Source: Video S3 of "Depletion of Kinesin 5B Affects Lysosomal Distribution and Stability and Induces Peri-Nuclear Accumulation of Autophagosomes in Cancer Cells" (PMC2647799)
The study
The authors deplete KIF5B, a microtubule plus-end motor, with siRNA in human cancer cell lines and examine lysosomes, cell survival, exocytosis and autophagy.

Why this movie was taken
It belongs to the autophagy part. The cells are MCF-7 human breast carcinoma cells stably expressing LC3-eGFP (green), depleted of KIF5B (the paper gives 72 h after siRNA transfection for these experiments) and treated with 6 nM concanamycin A, an inhibitor of the lysosomal V-ATPase that reduces autophagosome turnover and also induces their formation. LC3-eGFP can be diffuse in the cell or concentrated in dots, which the authors score as autophagosomes. There is one fluorescence panel; no separate marker for the nucleus or other organelles is described for this movie. A companion movie shows control siRNA cells. The printed clock runs from 0 to about 40 min over 161 frames, about 15 s apart on average. Whether time zero is the moment of drug addition is not stated. No scale bar.

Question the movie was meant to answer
In KIF5B-depleted cells under concanamycin A, does the LC3-eGFP signal change over time, and how is it distributed within the cells?

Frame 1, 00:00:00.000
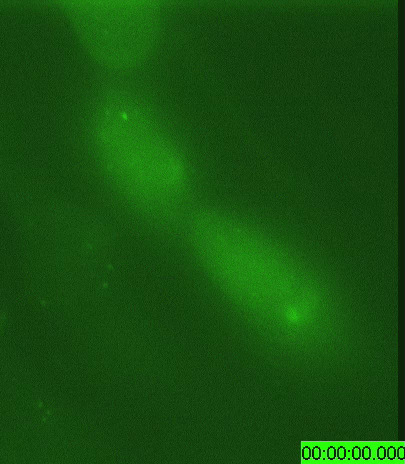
These MCF-7 cells hold most of their LC3-eGFP in a soluble pool, with very little gathered into dots. Normally, LC3 is cut and attached to phosphatidylethanolamine on growing autophagosome membranes, so a diffuse reporter becomes punctate. Autophagosomes then travel along microtubules, mostly inward on dynein, and fuse with lysosomes, whose V-ATPase-driven acidity lets hydrolases degrade the contents and the LC3 trapped inside. Concanamycin A blocks that pump, so dots should accumulate if cells keep forming autophagosomes. KIF5B carries cargo, including lysosomes in other cells, toward microtubule plus ends; its depletion tests whether this outward transport matters for autophagosome formation, position or turnover.

At clock zero, three brightly expressing cells, one only partly in view, show smooth signal through their bodies. No nuclear boundary stands out, probably because LC3-eGFP also enters the nucleus, as known from other work, and because out-of-focus light blurs it. The middle cell has one small, sharp dot near one end, and its elongated neighbour has a broader focus toward its far end, which could be clustered autophagosomes, one out-of-focus structure or a protein aggregate. Scattered faint dots nearby probably belong to dim, low-expressing cells. Dots alone cannot separate new formation from blocked clearance.

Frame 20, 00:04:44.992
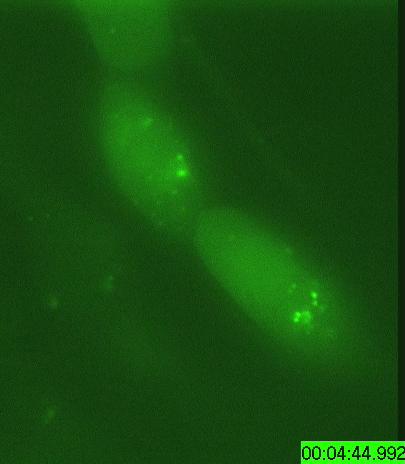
The two fully visible cells now show LC3-eGFP in clusters of vesicle-like dots, probably autophagosomes gathered in one part of the cytoplasm. In the elongated cell, the broad focus at the far end resolves into two spots by about 2:30 and into several by 4:00, so a vesicle cluster now looks likelier than the single structure or aggregate I allowed for. The middle cell's flank, hazy at first, sharpens into two bright dots, while dots at its other end appear briefly and then weaken.

Much of this gain probably comes from a focal shift, since cell outlines sharpen while dots in the dim cells blur, so new formation isn't established. The diffuse pool shows no obvious loss.

The dots stay grouped beside a smooth, dot-free oval that may be the nucleus. Dynein-driven gathering, less opposed without KIF5B, could explain this, but autophagosomes also cluster near the nucleus in normal cells, so the control matters.

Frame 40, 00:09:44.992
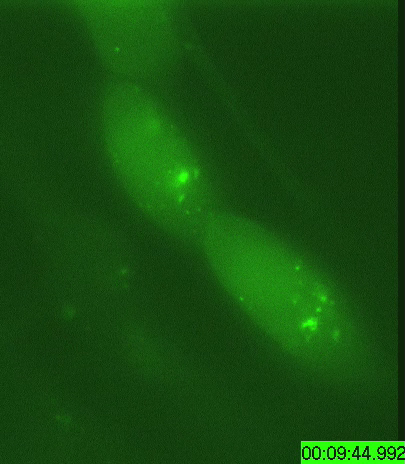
The autophagosome-like vesicles are gathering into tighter groups, while most LC3-eGFP stays diffuse. In the middle cell, two neighbouring dots converge by about 6:30 into one focus, which is larger and brighter by 9:45. In the elongated cell, separate dots draw together into an irregular clump by about 7:15 and stay packed, with several others remaining apart nearby. Vesicles could be tethering, fusing with each other or with lysosomes, or simply overlapping in projection; this resolution cannot tell. Because blocked acidification should spare eGFP from quenching and degradation, any LC3 reaching lysosomes could stay visible, so some dots may be autolysosomes.

A few small dots also sharpen along both flanks of the smooth oval, supporting its identity as the nucleus. They could be new, newly arrived or just coming into focus. Short-range minus-end transport probably drives the gathering, but whether KIF5B loss favours it still needs the control. The whole field drifts, so the cells' shared displacement isn't migration.

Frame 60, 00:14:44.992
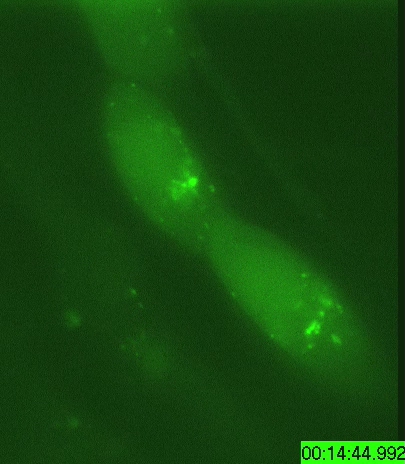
The autophagosome-like vesicles now behave as a loose, rearranging group in the middle cell and a nearly stationary one in its elongated neighbour. In the middle cell, the compact focus opens into a branched cluster by about 11:30. A string of dots then lines the nuclear flank beside it from about 12:15 to 14:00 and is fainter by 14:45, while the cluster persists. This weakens my earlier suggestion that the focus marked fusion: at least part of it was probably separate vesicles that were tethered or overlapping. The string could be vesicles travelling along a microtubule, but its direction is unclear, and vesicles moving through the focal plane could look the same.

The elongated cell's clump and its neighbouring dots largely keep their arrangement, suggesting they are tethered or confined, with no further gathering. Small dots emerge in the partly visible cell and a dim one, but focus may explain them. The diffuse LC3-eGFP pool still shows no clear loss, so any net autophagosome build-up remains small or unproven.

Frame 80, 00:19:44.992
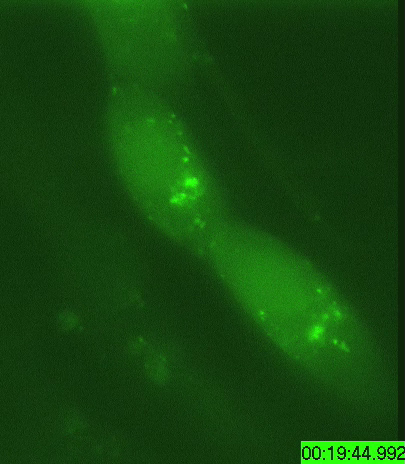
The middle cell's autophagosome-like vesicles are remodelling as a group without dispersing. Its branched cluster loosens into many small dots by about 17:15, forms an arc by 18:00, then condenses into two neighbouring clumps by 19:00 to 19:45. Such reversible packing favours tethered or crowded vesicles over wholesale fusion. Dots line the nuclear flank again, so the earlier string probably reflects a population persisting there, moving in and out of focus, rather than one passing convoy.

In the elongated cell, the main clump stays compact, while a nearby spot resolves into a pair by 16:30. A dot across the nucleus appears, fades and returns, so it isn't secure evidence of formation.

Short-range movement therefore continues despite KIF5B depletion, probably through dynein, other kinesins or residual KIF5B, yet most bright dots remain beside the nucleus. The middle cell shows more resolved dots, compatible with slow accumulation, but unclustering and focus could explain this, and its diffuse LC3-eGFP pool isn't clearly depleted.

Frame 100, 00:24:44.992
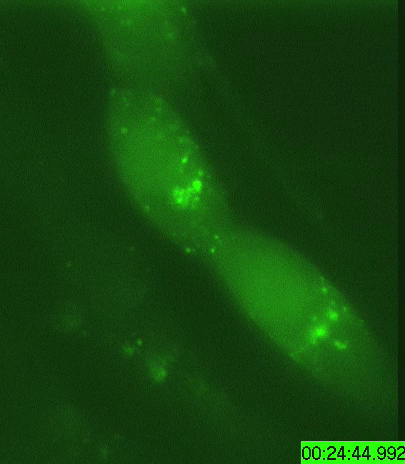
The middle cell now carries more separate, small LC3-eGFP vesicles away from its juxtanuclear cluster, and total dot signal rises by about a fifth there and a third in the elongated cell, the best hint so far of autophagosome build-up. In the middle cell, dots come and go at the end touching its neighbour until about 22:15, but a few persist there from 23:00 to 24:45, while others appear around the opposite pole. These could be newly formed autophagosomes, which in other cells often arise throughout the cytoplasm, or vesicles moved outward by residual KIF5B or other kinesins. Cell outlines sharpen until about 22:30, so focus explains part of the gain.

Meanwhile, the middle cell's two clumps rejoin into one granular cluster by 24:00, with individual dots still resolvable, again favouring tethering over wholesale fusion. The elongated cell keeps its main clump and loses the dot across the nucleus by 21:30; by 24:45 a faint line reaches from the clump toward that opposite flank, perhaps vesicles strung along a microtubule or a short-lived tubule. Most bright vesicles remain juxtanuclear, and the diffuse LC3-eGFP pool shows no clear drop.

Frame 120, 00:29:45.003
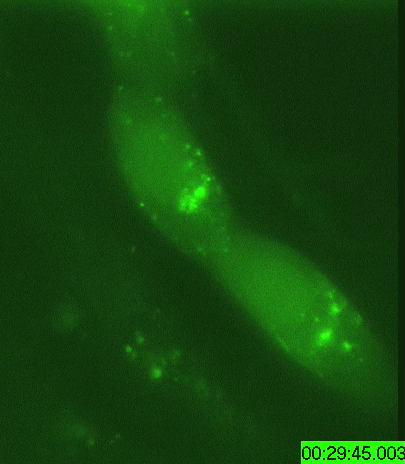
The cells keep most bright autophagosome-like vesicles beside the nucleus, while the middle cell's sparser peripheral population stops building up. Its dots near the elongated neighbour shift and persist to about 28:00, then are mostly faint by 29:45; those around the opposite pole also fade, and the cell's total dot signal stays level. This weakens my earlier hint of accumulation in this cell. Cell outlines stay about equally sharp, so a whole-field focal shift is an unlikely cause; single vesicles moving in depth or being lost could account for the fading.

The middle cell's juxtanuclear cluster changes outline but stays together and granular, with several dots beside it along the nuclear flank. In the elongated cell, the line from the clump toward the opposite flank breaks into separate faint dots by about 26:15 to 27:15, so it probably held several vesicles. A row of dots along the other edge sits closer to the neighbouring clump by 29:00 to 29:45, suggesting short-range gathering, possibly by dynein. Dot signal rises modestly in this cell, so the two cells are not in step. The diffuse LC3-eGFP pool shows no clear loss, so any net conversion to membrane-bound LC3 is too small to register there.

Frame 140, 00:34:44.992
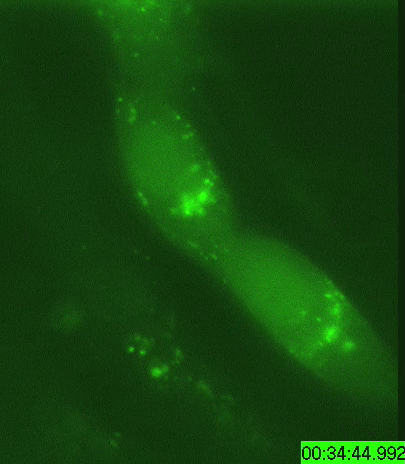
The autophagosome-like vesicles now form a broader juxtanuclear population in both fully visible cells, consistent with slow accumulation as concanamycin A blocks clearance. The middle cell's cluster spreads into a wider, still granular mass by 34:45 without breaking up. In its elongated neighbour, small vesicles again extend from the main clump toward the opposite flank, from about 31:45 and most clearly near 32:15, and by 34:45 the clump and the row along the edge form a nearly continuous arc around one end of the nucleus. Tethering and short-range transport, probably along microtubules, could produce this without fusion; the return to the same path as at 24:45 hints at a lasting track.

Peripheral dots also return in the middle cell, at the pole away from its neighbour from about 31:00, where a hazy spot resolves into a small group by 32:15, and near the contact between the cells. Their earlier thinning was therefore probably at least partly movement out of the focal plane, not lasting clearance. Dots in a dim cell brighten too. Cell outlines are no sharper than at 29:45, so focus alone does not readily explain the modest gain in dot signal. The diffuse LC3-eGFP pool remains prominent, and new formation is still unproven.

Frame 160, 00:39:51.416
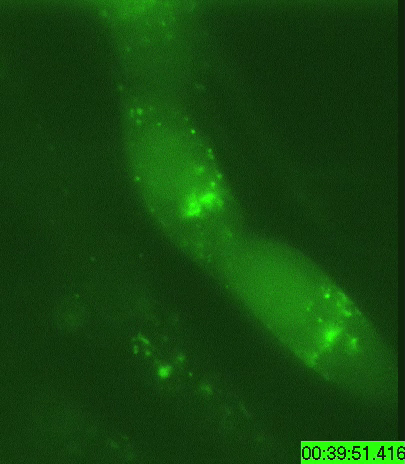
The autophagosome-like vesicles keep rearranging beside the nucleus without dispersing or merging into one body. In the middle cell, the cluster draws into a band by about 36:30 and ends as two touching lobes, with separate dots along the nuclear flank. In the elongated cell, the main clump holds and the two arms of the arc part ways. The row along the near edge loosens into distinct dots by 39:00 to 39:50, whereas the arm toward the opposite flank strengthens from about 36:00 and persists, so vesicles now span the cytoplasm at that end of the nucleus. Peripheral dots near the cell contact shift and dim again, with no steady outward or inward flow.

Dot signal rises by about a quarter in the elongated cell and a tenth in the middle one over these five minutes. Over 40 minutes, early focusing inflates the gain, but it continues after cell outlines stop sharpening at about 22:30, which supports real build-up under blocked turnover. The brightest vesicles stay juxtanuclear despite continuing short-range movement, as weakened outward transport would predict. In the companion control movie, dots also multiply but stay scattered without a comparable clump, which fits a role for KIF5B; one field of each cannot prove it.

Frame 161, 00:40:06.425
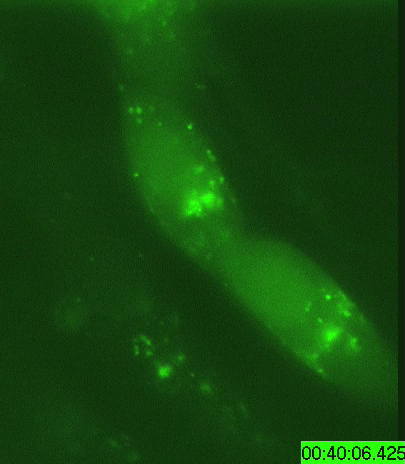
The autophagosome-like vesicles hold their juxtanuclear grouping over these last 15 seconds, while a few individual ones make short shifts. In the middle cell, the two-lobed cluster stays granular. Single dots on opposite nuclear flanks move slightly toward the pole away from the neighbouring cell, but nearby flank dots and the cluster do not follow, so this isn't whole-field drift. Short motor-driven steps or local jostling could explain it; two time points can't separate them or show which motor acts.

In the elongated cell, the clump keeps its position and a small dot sharpens at the cell edge beside it, too briefly to count as a new autophagosome. The diffuse LC3-eGFP pool is unchanged. This fits tethered or crowded clusters alongside a more mobile minority and leaves the 40-minute picture as it was: retained juxtanuclear vesicles, with net formation and the role of KIF5B loss unresolved here.

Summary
MCF-7 cells hold LC3-eGFP in a soluble pool and attach it to forming autophagosomes, which appear as dots. Normally these vesicles move along microtubules, mostly inward on dynein, and fuse with acidic lysosomes that degrade them. Concanamycin A blocks acidification, so vesicles should persist, while KIF5B depletion should weaken outward transport.

At clock zero the bright cells look mostly diffuse, with few dots. By 4:45 clusters are visible beside the probable nucleus, largely because focus improves. The middle cell's dots gather into a compact focus by 9:45, open into a branched cluster by 11:30, condense into two clumps by 19:00 and rejoin by 24:00. The elongated cell's main clump stays more stable, while an arm of vesicles reaches toward the opposite flank at 24:45, again near 32:15, and more lastingly from about 36:00. In the middle cell, sparse peripheral dots are prominent at 24:45, fade by 29:45 and return from about 31:00. At 40:06 the clusters remain juxtanuclear and granular, suggesting tethered or crowded vesicles rather than wholesale fusion. The diffuse pool persists throughout.

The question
The LC3-eGFP signal does change: more of it gathers in dots. Cell outlines sharpen until about 22:30, so the earlier gain is inflated by focus. From 24:45 to 40:06 outlines sharpen little further, yet dot signal rises by about a fifth in the middle cell and more than half in the elongated one, and roughly doubles in the dim cells. That supports real, slow accumulation, although vesicles moving in depth could contribute. Distribution is clear in the bright cells: the brightest dots cluster on one side of the probable nucleus, with fewer scattered peripherally and a smooth pool filling the cells.

In the companion control movie, dots also multiply under concanamycin A, so KIF5B loss is not needed for accumulation, but they stay scattered. Near 40 minutes the two largest dot groups hold a little over a third of the dot signal here, against about an eighth in the control. KIF5B loss therefore plausibly shifts autophagosomes inward, but this is one field of each, and the movie cannot separate new formation from blocked clearance.

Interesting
1. The clusters sit at one pole of the probable nucleus in both bright cells, possibly around the centrosome. In the companion KIF5B-depleted movie with a trans-Golgi marker, many LC3-eGFP dots gather among and beside the juxtanuclear Golgi, alongside others elsewhere, which fits. I am confident of the asymmetry, not its cause; autophagosome position also varies between normal cell types, from dispersed in HeLa to perinuclear in a melanoma line (PMC4906411). Test by imaging LC3 with centrosome, microtubule and nuclear markers, with dynein inhibition and KIF5B rescue.

2. The middle cell's cluster opens and repacks reversibly while staying granular. Vesicles may be tethered but slow to fuse; crowding is an alternative. Lost acidity alone need not stop fusion: in fly fat body, lysosomes lacking V-ATPase subunits still fuse with autophagosomes, whereas bafilomycin A1, a related drug, blocks fusion by another route (PMC4428688). I am moderately confident of reversibility, but not of its mechanism. Test with super-resolution or correlative electron microscopy and a LAMP1 marker.

3. The smooth, dot-free oval is brighter than the cytoplasm around it once focus improves, about 1.6-fold above background in the middle cell. This suggests LC3-eGFP enriched in the nucleus, as measured at about 1.8-fold in COS-7 cells, where enrichment did not depend on active export (PMC2843706). Greater cell thickness there could also contribute, and one cell in the Golgi-marker movie has a dark probable nucleus, so it is not universal. I am least sure of this. Test with confocal imaging and a nuclear dye, photobleaching the nuclear pool, and staining endogenous LC3.

